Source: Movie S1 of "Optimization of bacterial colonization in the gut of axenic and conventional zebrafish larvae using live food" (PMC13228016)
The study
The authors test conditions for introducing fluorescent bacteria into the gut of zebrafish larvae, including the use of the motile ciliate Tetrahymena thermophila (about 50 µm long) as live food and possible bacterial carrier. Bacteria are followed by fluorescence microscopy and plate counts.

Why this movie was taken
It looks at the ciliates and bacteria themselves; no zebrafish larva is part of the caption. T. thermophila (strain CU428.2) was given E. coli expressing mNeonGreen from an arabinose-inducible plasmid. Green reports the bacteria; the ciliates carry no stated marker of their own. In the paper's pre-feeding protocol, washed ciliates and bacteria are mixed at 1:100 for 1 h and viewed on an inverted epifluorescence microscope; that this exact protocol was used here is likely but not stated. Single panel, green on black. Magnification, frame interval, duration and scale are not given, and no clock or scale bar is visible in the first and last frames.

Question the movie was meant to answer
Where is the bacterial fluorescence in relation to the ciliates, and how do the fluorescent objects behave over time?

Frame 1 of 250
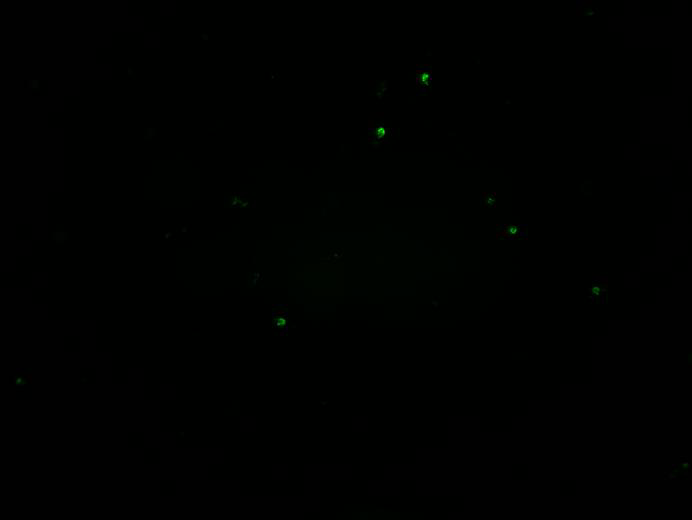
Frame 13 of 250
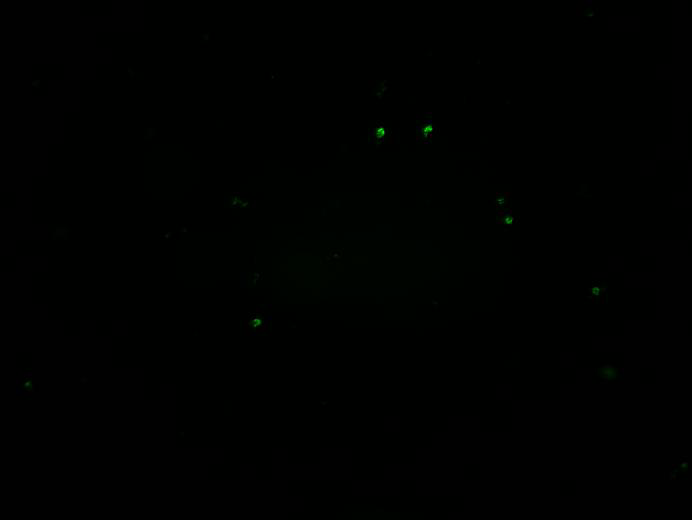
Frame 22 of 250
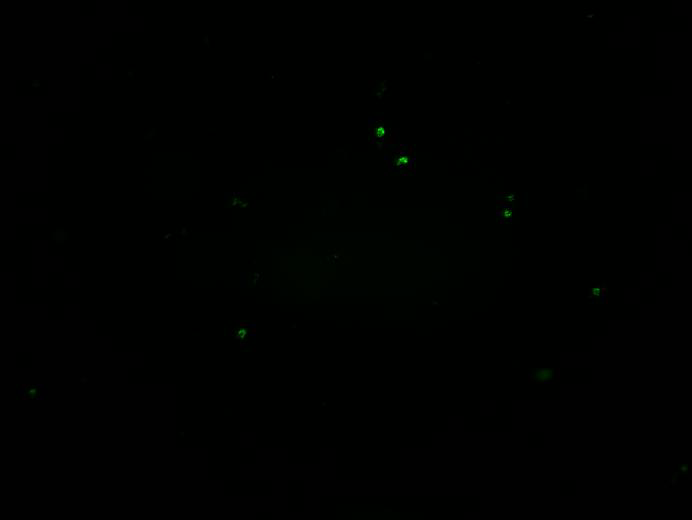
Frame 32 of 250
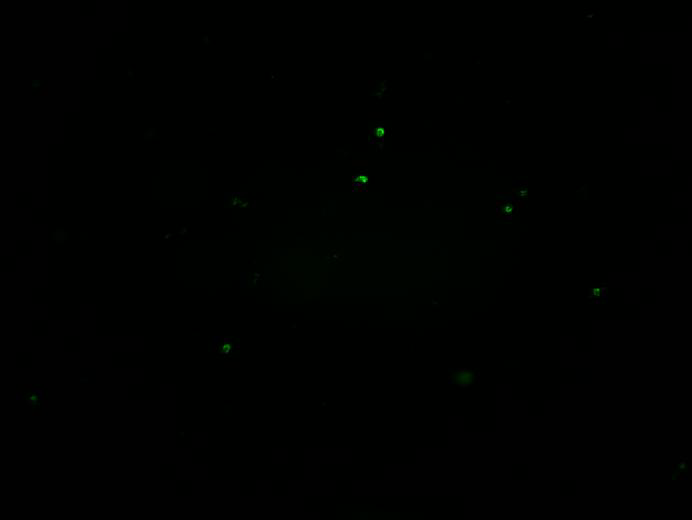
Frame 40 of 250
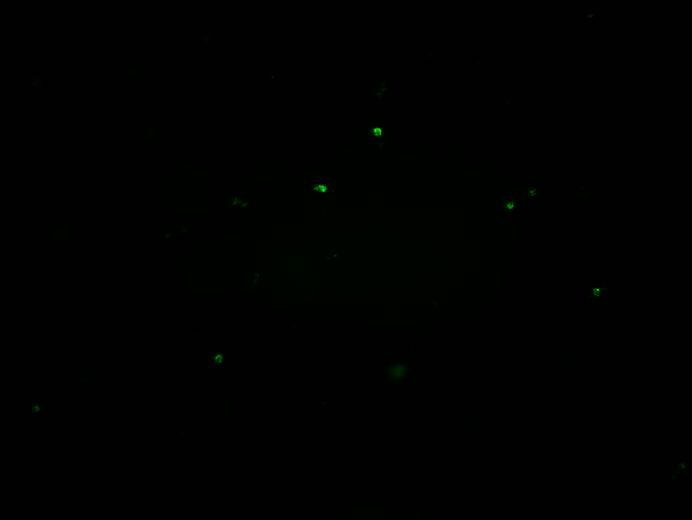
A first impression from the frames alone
A slow cell keeps looping clockwise through more than two turns. Seen: the packet goes right and down, then left, up and right again, and repeats this order. It reaches the low side of its loops near frames 45, 127 and 195, then heads left and slightly up to the end. The loops are open and shift a little. The notes recorded only a U-turn and curving. Established: rotating-body swimmers near a wall often circle with a sense set by their chirality and the wall. Inference: this cell is probably swimming in a persistent surface-associated state, or has a lasting ciliary asymmetry, and its local confinement is not random wandering.

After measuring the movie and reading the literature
A slow glowing ciliate circles clockwise, neighbours circle anticlockwise
One slow, bacteria-loaded object, probably a Tetrahymena, turned clockwise through nearly two and a half unbroken turns before bending back slightly, while the two other slow objects followed through the whole movie turned mostly the other way.

Two limits come first. The movie cannot show which surface any cell is near, nor its cilia, so the cause of the turning is untested. And the statistical test against slow random turning gave mixed answers.

The movie shows E. coli fluorescence packed into small bright spots; ciliate bodies are not visible. The first reader singled out a dim spot at lower left that seemed to circle clockwise. Tracking every frame confirms it. The spot forms one continuous track through all 250 frames, never comes near another tracked object, and moves far more than debris or detection jitter. It turns clockwise without interruption for 861 degrees between frames 30 and 215, about 2.4 turns, with low points at frames 49, 128 and 198. The loops are uneven: circles of about 12 to 13 pixels radius joined by wider arcs of 21 to 26 pixels, with moving centres. In the last quarter the bias is gone, and the spot slows and bends back by 97 degrees. Among ten moving tracks it is the only one with a clockwise run beyond a full turn.

The neighbours matter. Three of the ten tracks turn more than 360 degrees net: this one clockwise, two anticlockwise. A single wall chirality would give one sense, unless the cells are on opposite surfaces. A bias belonging to each cell fits, but so may chance: with a turning memory estimated after removing each cell's mean turn, three such tracks are unlikely (combined p=0.004); with the memory estimated from raw turning they are not (p=0.13). Another slow track has mixed turning, so slow movement alone does not fix the sense.

Constant sharpness shows that the spot stays near one focal plane, and ciliates are known to slide slowly on surfaces. Both fit the reader's surface idea without proving it. There are no unloaded cells to compare, so no effect of bacterial load is claimed.

The source paper uses this movie only to show engorged swimming ciliates; the text read discusses no paths. The opened figures show larvae, counts and a schematic, and the second movie shows a larval gut.

The nearest paper opened already counts clockwise and anticlockwise turning in CU428 Tetrahymena. What is left is three objects in one field holding opposite senses. The observation is sound; its interest is modest. A focus stack placing each cell at top or bottom glass, with longer tracks, would decide.

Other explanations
1. Slowly varying random turning with memory comparable to a loop: about 30%. For: uneven radii, final reversal, raw-correlation null not rejected, a slow track with mixed turning. Against: 861 deg unbroken.
2. One shared wall chirality setting the sense for all cells: about 5%. Against: 2 of the 3 persistent turners go the other way. It survives only if they sit on opposite surfaces.
3. A free bacterial clump or fecal pellet carried in a vortex: about 5%. For: no cell body seen in the aligned average. Against: loop centres shift and a faint speck nearby did not circulate. Compression hides unlabelled bodies and faint tracers, so this is not excluded.
4. Weak avoiding responses: about 3%. Tetrahymena can swim in small circles or spin in repellents (PMC3657412). No abrupt reversal was seen in the run.
5. A helix along the optical axis seen end-on: about 1%. Sharpness is constant and radii are irregular.
6. Identity swap, drift or compression artefact: under 1%.

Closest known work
Nearest: PMC9367449 (opened at passages): tracks T. thermophila including wild-type CU428 and counts 'rotation movement', clockwise plus anticlockwise turning above 180 deg (6.7 counts for untreated wild type; distance was measured over 10 s). Same: turning of both senses is a routine measured behaviour. Differs: no bacterial load reported in the passages, and they do not give persistence of sign per cell. Left as new: only that three loaded objects in one field kept opposite senses.
PMC6284593 (opened): Paramecium and T. pyriformis slide slowly on glass; no handedness in the part read.
PMC3794946 (opened at passages): T. thermophila slowed at the water-air interface; circling cited for bacteria.
PMC5832702 (opened at passages): T. thermophila between plates, curved escape paths, not repeated circling.
PMC8531007 (opened at passages): right-handed helices; some cells swim straight or move randomly after hitting glass.
PMC3657412 (opened at passages): small circles or spinning in avoidance.
PMC8622496 (opened at passages): accumulation at interfaces.
PMC8208649 (opened at passages): Paramecium review; full-circle turns after strong stimuli.
PMC4438609 (abstract only): E. coli circle near surfaces, sense set by surface properties.

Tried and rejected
Identity swap and stage drift (rejected). Smoothing artefact (net turn stable for windows 9-41). Defocus (sharpness constant, and the measure does pick out a defocused swimmer). Shared chirality in its simple form (rejected). Cell body by heading-aligned averaging: none visible for any track, so uninformative. Search for faint moving tracers near the loops: only compression-level signal (maximum 3.1 grey levels), so it cannot settle a vortex. Random-turning nulls: mixed. Brightness follows position (r=0.74 with x) and was not read as body rotation. The two slow right-hand movers pass within 7 px at frame 171 but differ over twofold in peak brightness, so identities were kept.

